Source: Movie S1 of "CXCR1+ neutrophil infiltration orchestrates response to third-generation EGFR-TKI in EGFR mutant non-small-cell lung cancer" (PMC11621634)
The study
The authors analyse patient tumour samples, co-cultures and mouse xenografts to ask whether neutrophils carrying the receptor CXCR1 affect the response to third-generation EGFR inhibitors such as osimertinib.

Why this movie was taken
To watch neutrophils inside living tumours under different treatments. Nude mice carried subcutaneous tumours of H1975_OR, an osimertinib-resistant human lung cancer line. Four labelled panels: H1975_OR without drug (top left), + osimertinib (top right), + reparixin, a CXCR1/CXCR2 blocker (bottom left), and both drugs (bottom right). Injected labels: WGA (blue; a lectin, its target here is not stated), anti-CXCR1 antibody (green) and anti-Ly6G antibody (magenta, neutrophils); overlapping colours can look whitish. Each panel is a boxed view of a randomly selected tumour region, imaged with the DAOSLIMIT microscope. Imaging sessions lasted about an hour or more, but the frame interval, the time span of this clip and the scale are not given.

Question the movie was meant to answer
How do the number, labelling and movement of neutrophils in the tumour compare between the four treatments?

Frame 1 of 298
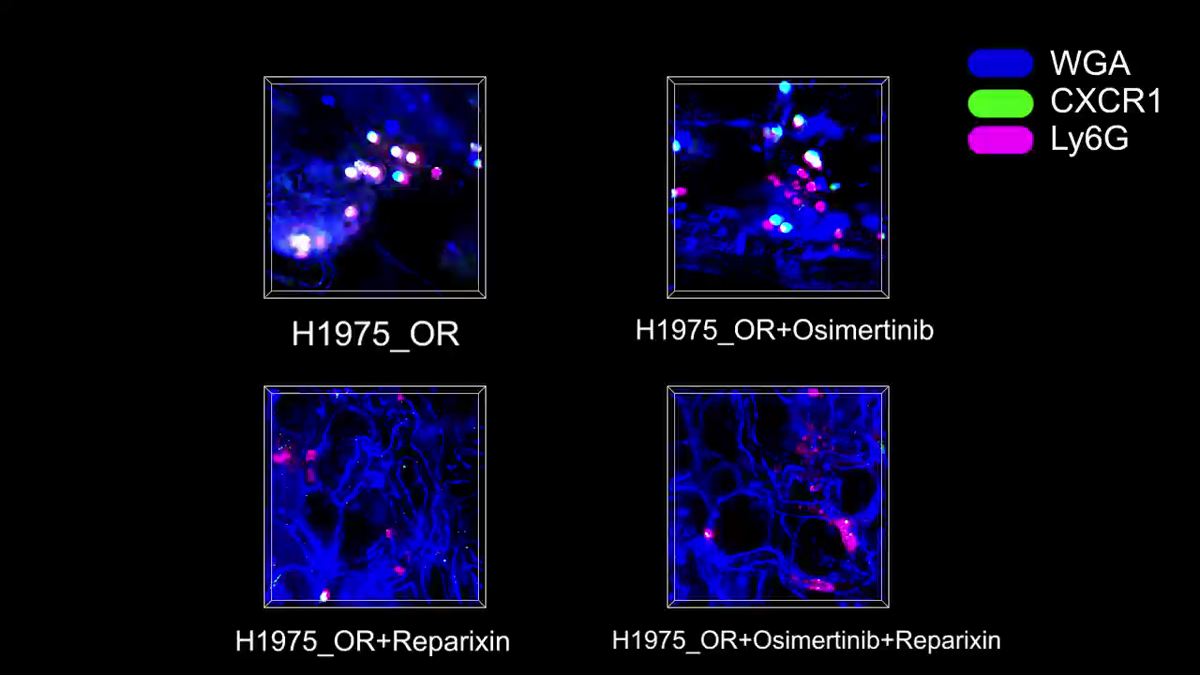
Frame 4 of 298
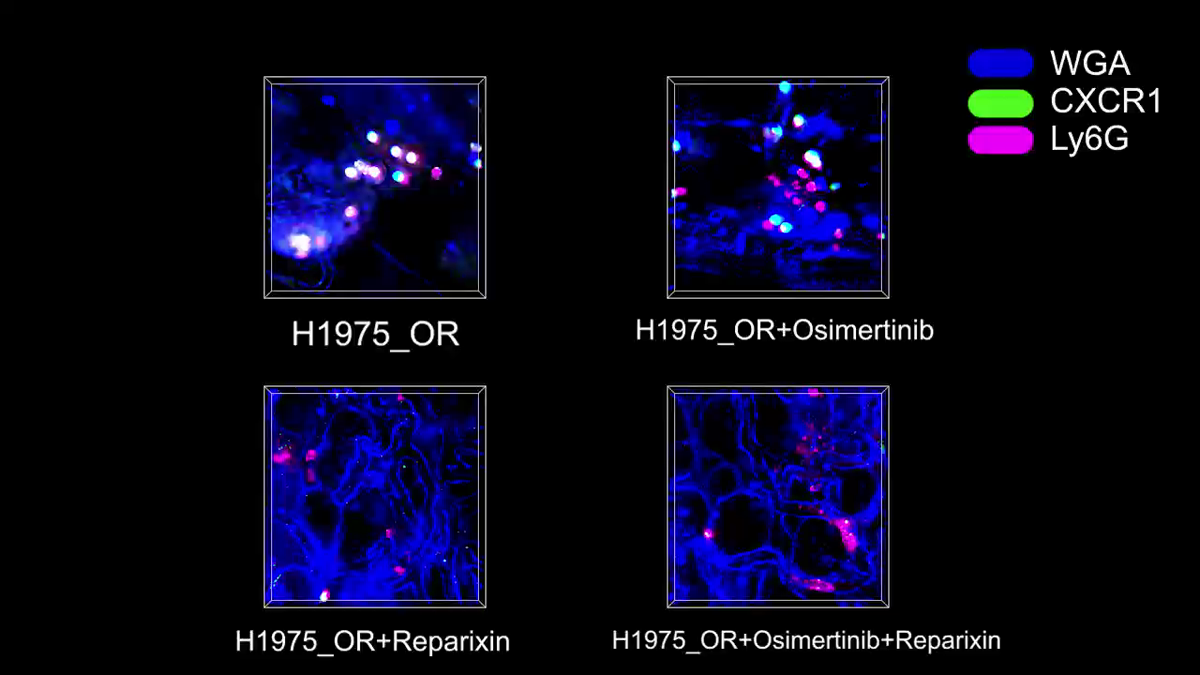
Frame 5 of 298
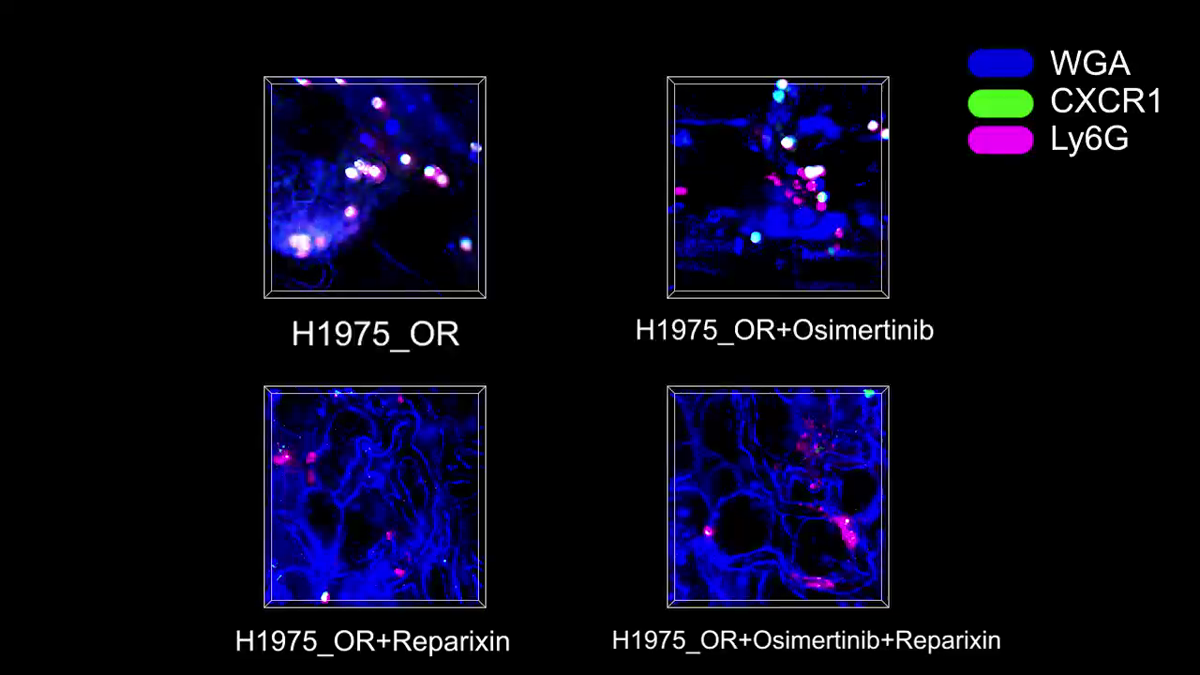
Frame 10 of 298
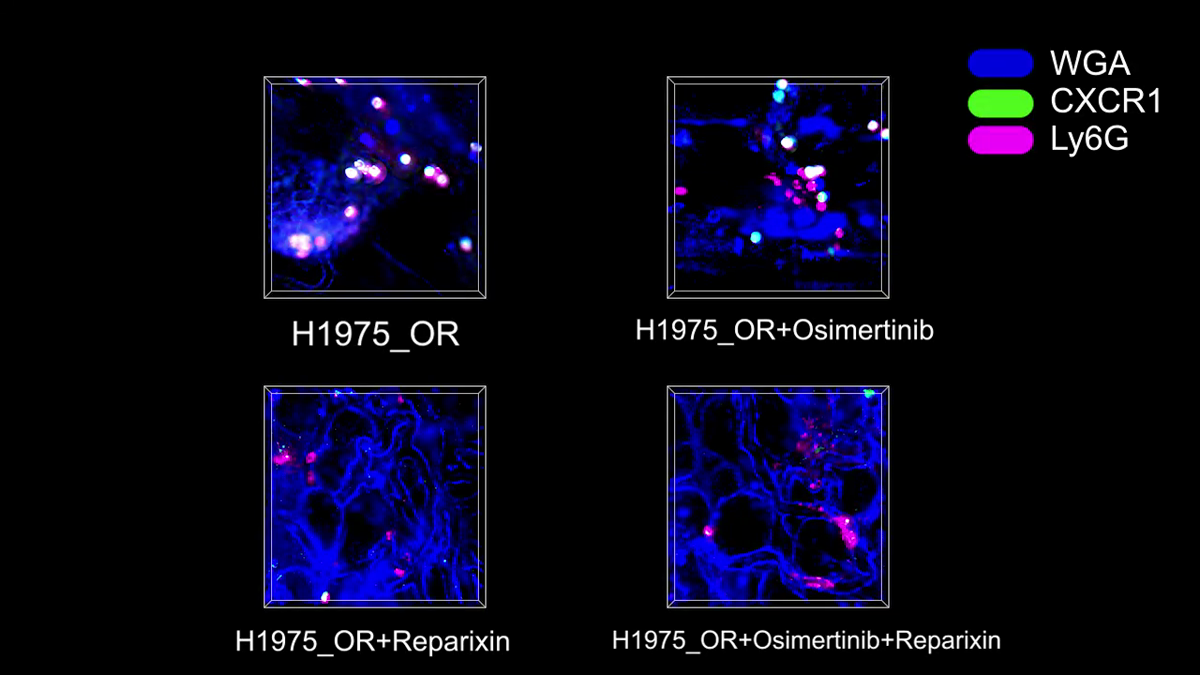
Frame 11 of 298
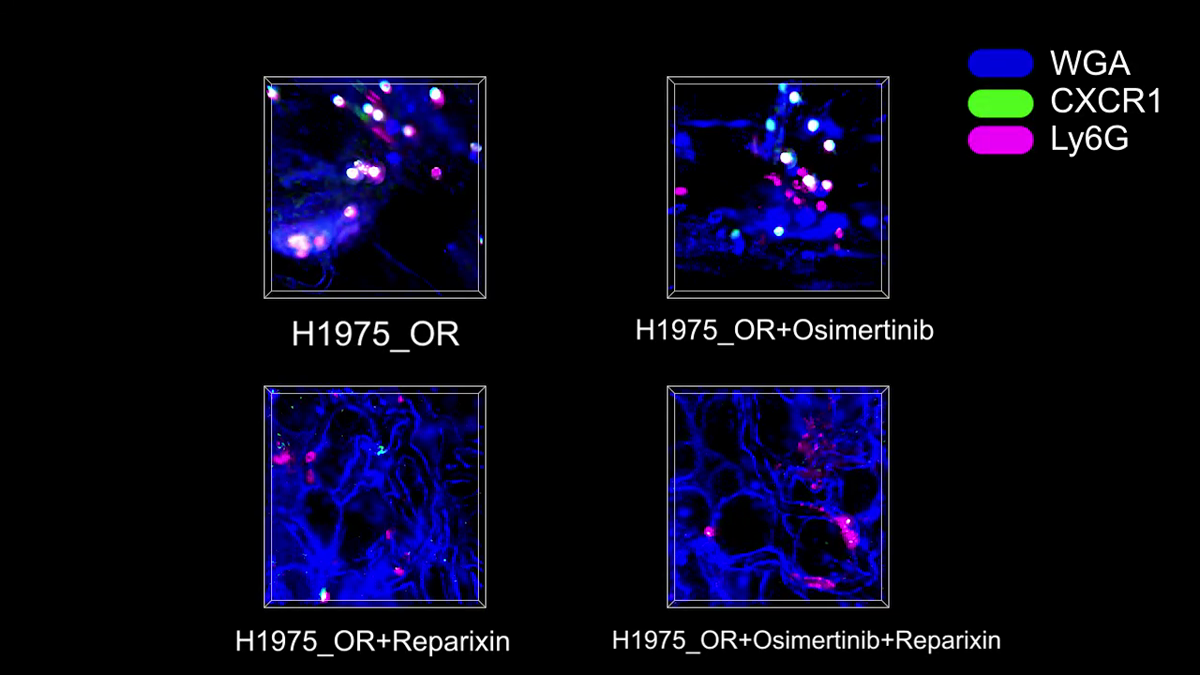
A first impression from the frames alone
Lodged neutrophils lose CXCR1 signal, apparently with WGA, but keep Ly6G. Seen: cells that show all three labels early become mostly Ly6G-only while they stay in place. The lower cluster and the central anchor are fully overlapping at frame 1 and Ly6G-dominated by 298, while new arrivals stay bright in all labels. Under osimertinib, a cell lodged below the thick WGA band also shifts toward Ly6G between about 145 and 191, whereas the cell parked on the band (about 213-289) stays strongly triple-labelled. The notes treated this as CXCR1 loss alone. The apparent joint decline of WGA and CXCR1 suggests a general change, such as membrane turnover, bleaching of two less stable dyes, or cells leaving the space where label is replenished. It could make CXCR1-low a readout of residence time instead of a separate subset, including for the group already CXCR1-low at frame 1. Inference: which cause applies is open. The display saturates, so modest losses may be hidden.

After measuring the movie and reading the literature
Parked neutrophils lose green stain, probably dye bleaching
Neutrophils that sit still in the tumour slowly lose their green CXCR1 stain while newcomers stay bright, but tiny stained specks in another tumour fade the same way, so light-induced fading of a fragile dye is more likely than receptor loss, although no control in the paper can prove it.

No fixed-cell control, light-dose series or dye swap exists in these files, so the cause below is inferred.

The first reader saw neutrophils lodged in the tumour turn from white to magenta, and proposed joint loss of CXCR1 and WGA with Ly6G kept. The green loss is real in 7 of 7 parked, measurable cells or clusters, from three panels in two movies. The clearest, between the two untreated clusters, falls smoothly from 178 to 7 while red falls from 240 to 212. New arrivals stay saturated. An automatic search for later arrivals is less clean: 10 of 13 end lower.

The other two parts do not hold. The magenta display contains blue, so losing green alone turns white to magenta, and WGA in the bright cells cannot be read. Ly6G is not constant: it fell in 29 of 32 static regions and rose in 3. Saturation hides this in bright cells. The lower cluster also gains a new cell.

Whole neutrophils are not needed for the fading. In the PC9 osimertinib+reparixin tumour, 11 of 12 persistent specks, far smaller than a cell, lose over half their green; the number of green specks falls from 40 to 1 while red ones fall from 33 to 12, and reversing time shows no matching gain. Whether specks are debris, platelets or cell fragments is unknown. Tissue WGA is lower at the end in 7 of 8 panels, rising slightly in the eighth.

The Methods list the CXCR1 antibody as a PE conjugate and Ly6G as Alexa Fluor 647. PE is known to bleach quickly (established knowledge). Cells outside the field are not illuminated, so arrivals would bring fresh dye (inference). I put unequal bleaching at about 80%.

Some measurements sit badly with it. Fading rates differ more than fourfold between cells, and a few tiny bright objects in the reparixin panels keep most or much of their green. Antibody dissociation would also affect specks. Receptor internalisation is known in neutrophils and could add to the loss.

The passages I read do not report the change, and Fig 6i shows single stills. Nearest opened work says antibody-labelled immune cells bleach quickly under intense light in living mice. What remains is a caution: in these movies a parked cell that has become magenta-only should not be called CXCR1-negative. The flow cytometry in Fig 6g does not depend on the movies, and the cells already CXCR1-low at frame 1 stay unexplained.

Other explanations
(A) Real loss of surface CXCR1 in lodged cells as main cause: about 8%. For: Cxcr1 internalises in zebrafish neutrophils at wounds (PMC6856356); human CXCR1/2 are internalised on ligand binding (PMC3334654); fading rates vary between cells. Against: internalisation need not dim a bound dye (inference); specks fade in 11 of 12 cases; red and WGA also fall. Surface versus total receptor cannot be tested here.

(B) Membrane turnover or dilution of all labels: about 5%. For: several labels fall. Against: specks fade; WGA in bright cells is unmeasurable.

(C) Antibody dissociation, clearance or loss of replenishment: about 5%. For: would affect specks as well as cells, so the specks do not exclude it. Against: late arrivals are still bright, which fits badly with general clearance.

(D) Defocus or drift: about 2%. Against: key single cells move 3 px or less and red does not fall in step.

(E) Display rescaling or codec: under 1%. Against: arrivals stay saturated and the box frame stays at 148.

Separate: osimertinib cells almost Ly6G-only at frame 1 carry white remnants at frames 1-10, gone by about 40. Earlier light exposure, poor entry of a large PE antibody, or a real CXCR1-low subset all remain open. Flow cytometry finds about 24% CXCR1+ (Fig 6g), so a real CXCR1-low group is plausible.

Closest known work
Nearest opened for the biological reading: PMC6856356. Same: Cxcr1 changes in live clustering neutrophils. Differs: zebrafish, encoded receptor timer, membrane redistribution, no injected PE antibody.
Nearest opened for the artefact: PMC11994454. Says immune cells labelled with flow antibodies bleach quickly under intense spinning-disk light in living mouse spleen, while confocal scanning light-field shows little. Same: bleaching of antibody dyes in vivo. Differs: no CXCR1-PE and no unequal two-dye fading in parked cells. What is left as new is only that caution for this dataset.
PMC3334654 (opened): lower CXCR1/2 on human neutrophils, linked to adhesion; no single-cell time course.
Not opened, abstract only: PMC3584473 (antibody dyes differ in photostability), PMC12006003 (bleaching alters morphometry), both; PMC3290456 (phycoerythrin bleaches in cyanobacteria), a check.

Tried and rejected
My first speck test (22 of 23 fading) is withdrawn: it chose pixels bright in frames 1-4 only, many from specks that then moved. It is replaced by persistent, jitter-tolerant tracking with a reversed-time control (11 of 12). A fixed-pixel persistent test found only 4 specks in that panel, because specks jitter. Reversed selection in the untreated panel was uninformative, since cells pass through the same pixels. Late-lodging tracks: 10 of 13 lower, 3 not, contaminated by neighbours. Anchor and osimertinib clump trackers hopped to neighbours; those fits are not used. WGA from blue in bright cells: rejected, magenta supplies blue and it clips. The 'WGA haze' and blue-blob ROIs were uninformative. One H1975 reparixin object lost green and red together and may have left.

